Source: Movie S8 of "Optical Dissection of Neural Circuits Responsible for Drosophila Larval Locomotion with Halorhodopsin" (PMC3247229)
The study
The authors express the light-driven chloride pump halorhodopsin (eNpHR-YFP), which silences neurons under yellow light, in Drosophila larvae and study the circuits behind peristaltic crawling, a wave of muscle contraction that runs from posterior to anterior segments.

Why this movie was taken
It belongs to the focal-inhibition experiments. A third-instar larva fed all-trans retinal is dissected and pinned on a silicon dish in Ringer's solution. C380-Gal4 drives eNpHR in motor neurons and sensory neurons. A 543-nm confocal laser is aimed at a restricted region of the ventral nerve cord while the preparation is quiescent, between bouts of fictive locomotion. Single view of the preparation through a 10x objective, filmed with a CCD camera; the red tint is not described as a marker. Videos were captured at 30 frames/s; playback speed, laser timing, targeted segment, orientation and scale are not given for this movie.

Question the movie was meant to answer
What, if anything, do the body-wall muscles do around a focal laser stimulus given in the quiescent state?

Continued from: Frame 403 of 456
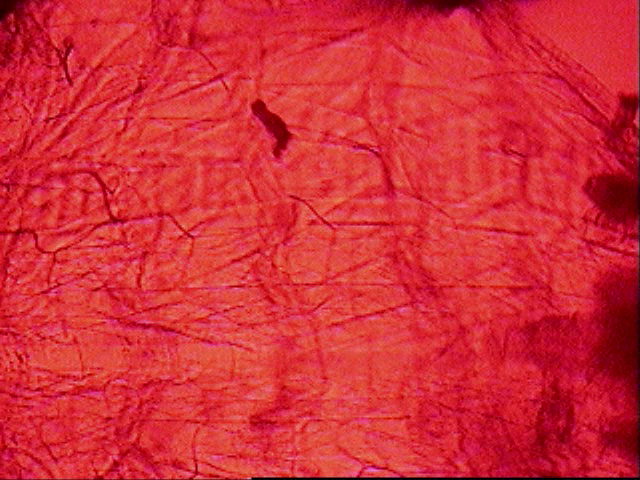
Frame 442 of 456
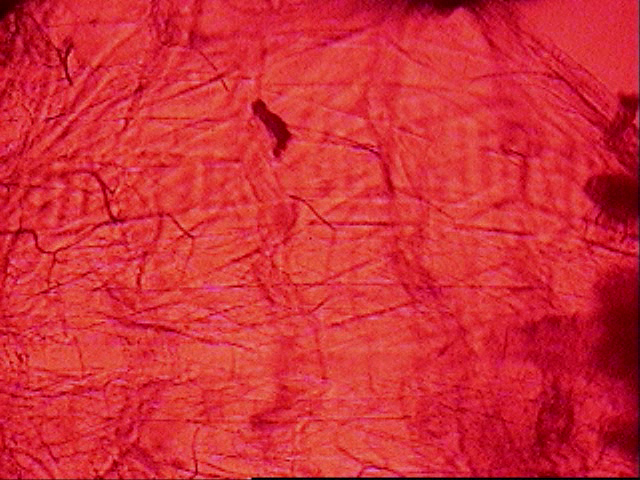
The motor circuit is still quiet after the longer stimulus, so delayed rebound has now failed to appear in both trials. No laser patch returned around frame 415, confirming that scanning stopped mid-sweep. The targeted neurons have probably had about 42 dark frames (1.4 s in real time) to recover. The body wall is at rest again: the faint creep of this trial ended with the light, tracheae and muscle bands now hold their places, and no twitch or wave starts. Since the longer exposure gave no rebound either, any chloride load was probably too small, or cleared too quickly, to push these neurons into bursts.

The trial also works as a partial control: neither light, warming nor pump shut-off evoked a twitch, so a clear effect of the same stimulus during a wave would more likely reflect lost motor drive than a contraction caused by the laser. In a companion movie of this preparation, light at the same spot during a wave did make the contracting segment lengthen, which supports effective silencing. The slow shift during light means that the stimulus may not be entirely neutral for the resting wall. A larva without retinal would show whether that needs the pump.

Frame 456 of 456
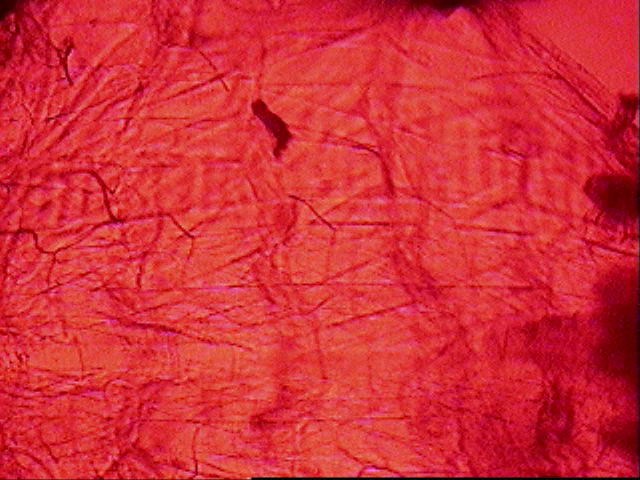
The motor circuit ends the movie without having produced a wave, with its body-wall muscles relaxed. Muscle bands and tracheae hold their places beside the target and farther away. No light has returned, so the targeted neurons have probably had about 56 dark frames (1.9 s in real time) without visible rebound or the start of a crawling wave.

For the question asked, two trials of focal light in a quiescent preparation gave no twitch, local bunching or wave. The simplest explanation is that hyperpolarisation took little away from motor neurons that were hardly firing, and that it neither released other circuits strongly nor primed a rebound burst. Pumping that failed altogether is unlikely, because light at the same spot relaxed a contracting segment in a companion movie of this preparation. What the light did accompany was a slow slide of the far wall toward the lit end, a little over 1% of the wall's length in the first trial and about a quarter of that in the second. It did not reverse in the dark, so I read it as a small change in resting tone or slack, cause unknown. Subthreshold changes would need electrical recording from the muscles or motor neurons.

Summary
In this filleted larva, motor neurons in the ventral nerve cord drive segmental body-wall muscles, and central circuits recruit the segments in sequence to make a crawling wave. The notes cover frames 151–456 (about 5–15.2 s at 30 frames/s). Playback is probably real-time, because the same laser sweeps last twice as long in the half-speed companion movie. Before the first stimulus the muscles showed no twitch or wave, only a fading creep of the wall. A laser patch then appeared on the presumed cord in two trials, at frames 200–247 (6.7–8.2 s) and 333–400 (11.1–13.3 s). Each was a series of roughly 15-frame sweeps restarting about every 20 frames and ending mid-sweep. Halorhodopsin in neurons under the beam should have pumped chloride inward and hyperpolarised them, though this was not measured. The muscles gave no twitch in the light, in the short gaps, or during 85 and 56 dark frames afterwards. The wall far from the cord did slide slowly toward the lit end during the light, shortening the visible wall by a little over 1% in the first trial and about a quarter of that in the second.

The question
The muscles showed no local twitch, bunching or wave in either trial. Frames 334 and 375 show the wall during illumination, frame 237 a dark gap, and frame 456 the late recovery. This fits motor neurons with little firing to lose, and argues against strong release of motor drive or a strong rebound burst. The muscles of the lit neurons are probably in view: in the companion movie of the same preparation (Movie S7, aimed at A2), light at the same spot made a contracting mid-view segment lengthen within about 0.3 s, and it shortened again in the dark gap. That contraction shortened the same stretch of wall by about a quarter, some twenty times more than the slide seen here. So silencing at this spot probably works, and a quiet circuit gives it little to act on. The answer is partial, because the slow slide began soon after light onset in both trials and stopped within about a second of its end. A small effect of light on resting tone therefore cannot be excluded.

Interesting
First, the slow slide. It sped up about 0.3 s after the first light, ran smoothly through the dark gaps, stopped soon after the last sweep and did not reverse. It was spread over much of the wall and was not confined to one segment. Weak tightening of many muscles, loosening of muscle beyond the view, and warming or mechanical settling are all possible. I am confident of the movement, moderately confident of the link to light with two trials, and unsure of the cause. Repeats with no-retinal larvae, and after blocking motor output, would separate these.

Second, the circuit started no wave for at least 10 s, and two stimuli failed to trigger one. Its pauses may resist brief focal inhibition, or it may simply have been inactive. My confidence is low with one animal. Many trials timed against spontaneous bouts, with no-retinal controls, would test this.

Third, rebound bursting seems weak despite repeated exposure. Chloride loading may be small, or Shal current may hold back spikes; in other work longer hyperpolarisation lengthens the Shal-dependent delay to the first spike (PMC3022017). I am moderately sure there was no strong burst in the muscles in view, but unsure why. Patch-clamp recording during the same scan, with and without Shal knockdown, would tell.

